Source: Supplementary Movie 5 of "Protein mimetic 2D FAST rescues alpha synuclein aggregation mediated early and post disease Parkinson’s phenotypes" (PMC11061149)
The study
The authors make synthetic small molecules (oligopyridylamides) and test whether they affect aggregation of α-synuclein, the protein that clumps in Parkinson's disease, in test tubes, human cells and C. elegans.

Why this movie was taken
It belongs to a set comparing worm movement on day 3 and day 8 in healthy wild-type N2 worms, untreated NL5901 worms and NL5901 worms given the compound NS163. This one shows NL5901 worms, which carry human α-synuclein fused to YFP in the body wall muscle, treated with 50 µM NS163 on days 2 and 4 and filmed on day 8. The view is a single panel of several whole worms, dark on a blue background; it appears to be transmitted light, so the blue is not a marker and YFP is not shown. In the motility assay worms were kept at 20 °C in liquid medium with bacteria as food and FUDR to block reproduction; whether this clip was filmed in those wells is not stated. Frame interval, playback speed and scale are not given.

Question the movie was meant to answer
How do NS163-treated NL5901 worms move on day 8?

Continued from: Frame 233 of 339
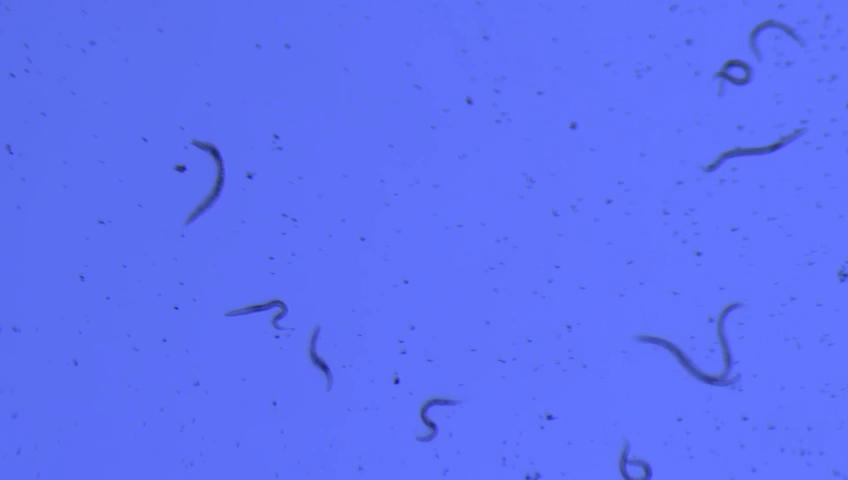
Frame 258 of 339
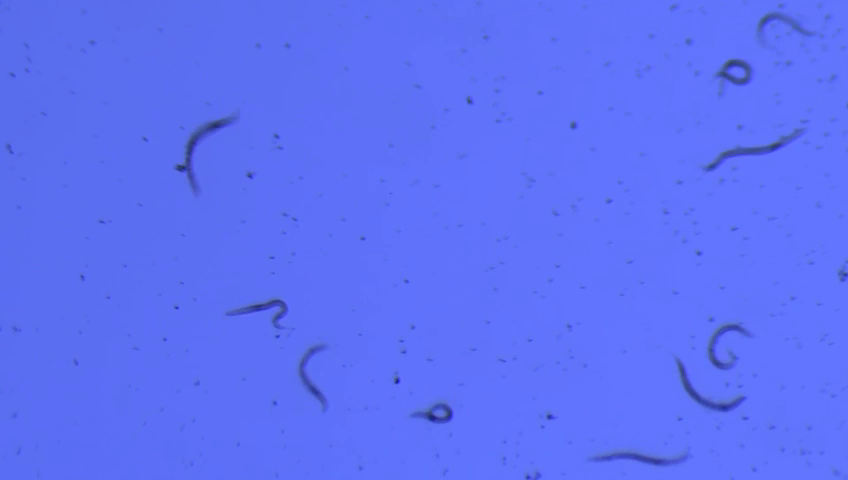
One worm holds its bend during prolonged contact. Of the two worms below the nearly straight one, the right-hand animal keeps nearly the same bend from about frame 237 to 245, in the plane of view, while lying against its neighbour. Its upper end turns first by 250, and a deep opposite C follows by 258, when the pair has separated. Drag or touch may have delayed it, as may intermittent motor drive.

Other worms that look straight are probably still bending. The neighbour reverses by 241 and returns by 247; around 251–252 it looks straight but shortened, with a dark tip. The isolated lower-left worm is nearly straight at 237–241, then looks strongly shortened, its upper end dark and hooked, at 243–244 and 249–251. Such foreshortening suggests that both have rolled and swing partly towards or away from the viewer.

The swimmer beside the hooked worm keeps a 13-frame cycle. The swimmer right of the small worm opens its near-loop into alternating shallow bends, so that coil was not fixed. The small worm slowly closes its previously extended right end into a loop, again showing coiling at either end. The three inactive worms make no swimming bends.

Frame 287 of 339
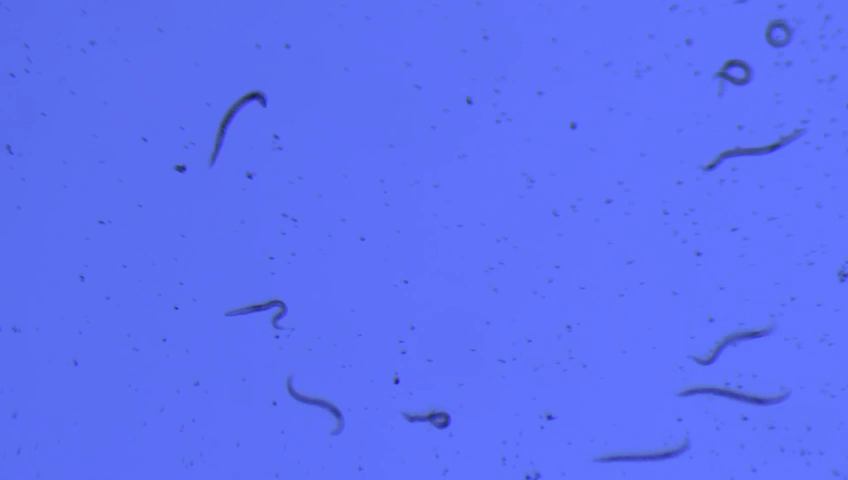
Tight coiling recurs in worms that were swimming. In the pair below the nearly straight worm, the upper animal closes into a loop by frame 263 and stays tightly coiled until about 277, then unwinds through an S at 282 to a shallow S at 287. The worm next to the upper coiled one, which had coiled and reopened earlier, changes bend repeatedly, then is closed into a ring at 287. The completed uncoiling shows that muscle can still relax, so coiling is probably a temporary motor pattern. Swimming C. elegans are known to curl into O or 6 shapes at times, more so with age (PMC4102393), so coiling need not reflect α-synuclein.

The lower-left worm makes full Cs both ways on a 10-frame cycle and advances toward its upper end, while the swimmer beside the hooked worm holds 13 to 14 frames. Alternating motor drive therefore persists without visible fatigue. The swimmer right of the small worm bends mainly one way and looks foreshortened with a dark folded end at 269–278, so rolling probably hides part of its stroke.

The small worm keeps its loop, but its other end shifts. The coiled, hooked and nearly straight worms stay still.

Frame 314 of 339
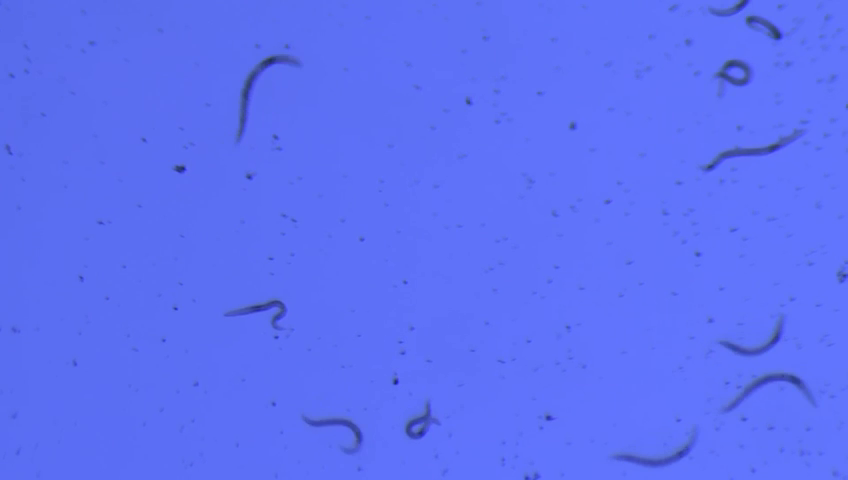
The worm that had been tightly coiled, the upper of the pair below the nearly straight worm, regains full swimming. Its right end begins a reversal at frame 296 and the body is arched the opposite way by 299. Full Cs on alternating sides then follow at about 304, 309 and 314, a cycle of about 10 frames, like its neighbour's. The motor circuit can therefore leave the coiling pattern and re-establish alternating contraction within a few strokes.

The swimmer right of the small worm now bends clearly both ways, so its recent one-sidedness was not lasting weakness. The isolated upper-left swimmer looks shallow and shortened, with a dark leading end, around 298–304, probably from rolling, then makes full bends while advancing toward its upper end.

The small worm opens its loop into an S by 296 and closes a new one by 309, in about one swim cycle, so its coiling is not always slow. The ring-shaped worm becomes compact, opens by 305, then folds again; tilt probably contributes. Another worm enters beside it. The earlier top swimmer left about three body lengths away, too far to return at its former pace, so this is probably a different animal. The three inactive worms stay still.

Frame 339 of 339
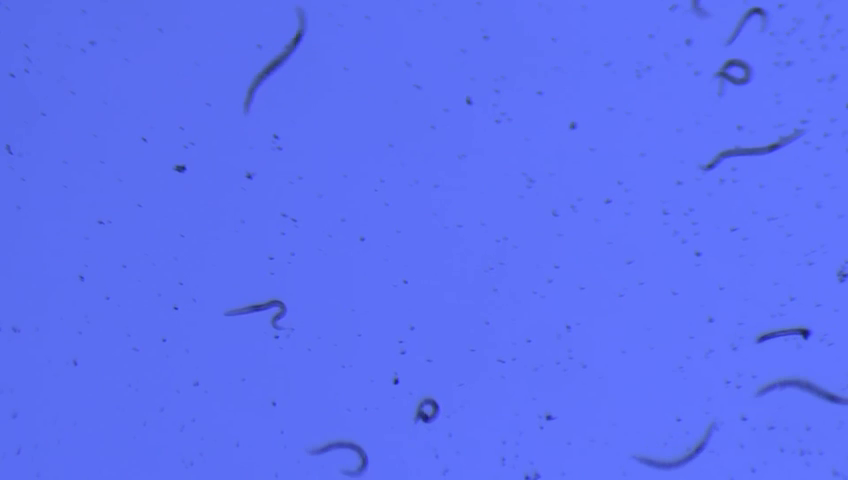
The movie ends with most visible worms still alternating dorsal and ventral contraction. The swimmer right of the small worm and the one beside the hooked worm repeat full opposite bends every 12 to 13 frames. The isolated upper-left swimmer alternates too, advancing toward its leading upper end.

The worm that had folded into a ring beside the upper coiled one is nearly straight by 322, then bends repeatedly to 339, so its coiling was also temporary, though crowding makes its identity slightly uncertain. The lower worm of the pair looks nearly straight from about 322 to 335, but it shortens and its right tip darkens and hooks at 322–323 and 327–329, before a deep arch at 338. These keep its five-frame half cycle, so it has probably rolled rather than lapsed. Its neighbour swims, then shortens with a dark end at 339, probably also a bend seen nearly end-on. The small worm opens and recoils.

The coiled and hooked worms have stayed still for about 30 swim cycles, so paralysis or death is likelier than brief rest. The nearly straight worm never swims either, though its lower tip slowly unhooked, by weak muscle activity or passive shift. NS163's contribution requires the untreated comparison.

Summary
These day-8 worms swim by alternating dorsal and ventral muscle contraction, which from other work is driven by excitatory and inhibitory motor neurons. At least eight reverse full bends at some point, often every 10–14 frames. Reversals commonly begin at one end and spread. Several swimmers travel in different directions, each toward its leading end, probably its head: the lower-left worm covers almost four body lengths from frame 1 to 339, while debris stays put.

The slow bender holds its postures at first and reaches the regular pace by frame 117. Several swimmers seem to stop but probably roll: they look straight while their bodies shorten and their leading tips darken on the usual beat (lower-left worm 101–109, 161–167 and 199–203; another 187–198). Clearer holds occur in the swimmer beside the hooked worm (about 128–137 and 151–156) and in one worm lying against another (237–245), all during or soon after contact or close approach. Some swimmers coil temporarily: one is tightly coiled by 263–277 and swims fully again by 305–314. A small worm repeatedly forms and opens loops without sustained swimming.

Three worms, coiled, hooked and nearly straight, make no evident swimming bends from frame 1 to 339, about 30 swim cycles. Paralysis, prolonged quiescence and death cannot be separated.

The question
On day 8, most visible NS163-treated worms swim with vigorous, repeated two-sided bends, but performance is uneven: at least eight swim, one mainly coils and three do not swim. Frames 5–22 and 305–314 show the alternation, 187–201 a probable roll, and 1, 125 and 339 the sustained inactivity.

The movie answers how these worms move clearly in qualitative terms, but only partly in quantitative terms. Without frame timing, bends per minute cannot be calculated; worms also enter, leave and roll. In the matching day-8 clips, the image area changing between frames is about 0.2 of the worm area in untreated NL5901, 0.5 here and 0.7 in N2. That is in the direction of better movement, but these are single clips whose frame intervals may differ, so it does not establish an effect. Reduced aggregation is not addressed without YFP imaging.

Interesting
1. Most apparent pauses keep the swimming beat, as foreshortening (187–201 is clearest). A worm that bends only dorsoventrally and rolls a quarter turn would look straight from above, so counting bends in one view would underestimate motility. Confidence is moderate. Filming from two sides would test it. The holds that remain could be contact responses or intermittent motor drive; muscle calcium imaging would show whether activation stops.

2. Deep coils form and reopen, at either end of the small worm and in former swimmers (163–189 and 263–287). Curling is known in swimming wild-type worms and increases with age (PMC4102393), so ageing or ordinary behaviour could explain it, as could unbalanced excitation and inhibition. Confidence in the coiling is high, in its cause low. Coil frequency could be compared across N2, untreated and treated worms.

3. Outcomes look split between swimmers and non-swimmers rather than uniformly slowed. The nearly straight worm's hooked lower tip slowly opens over roughly the first 240 frames while debris and the coiled worm stay fixed, so it may be alive, though fluid could have shifted it. Confidence is low in so few worms. Gentle prodding would test responsiveness, and scoring YFP inclusions in the same individuals would test whether aggregate load predicts movement.

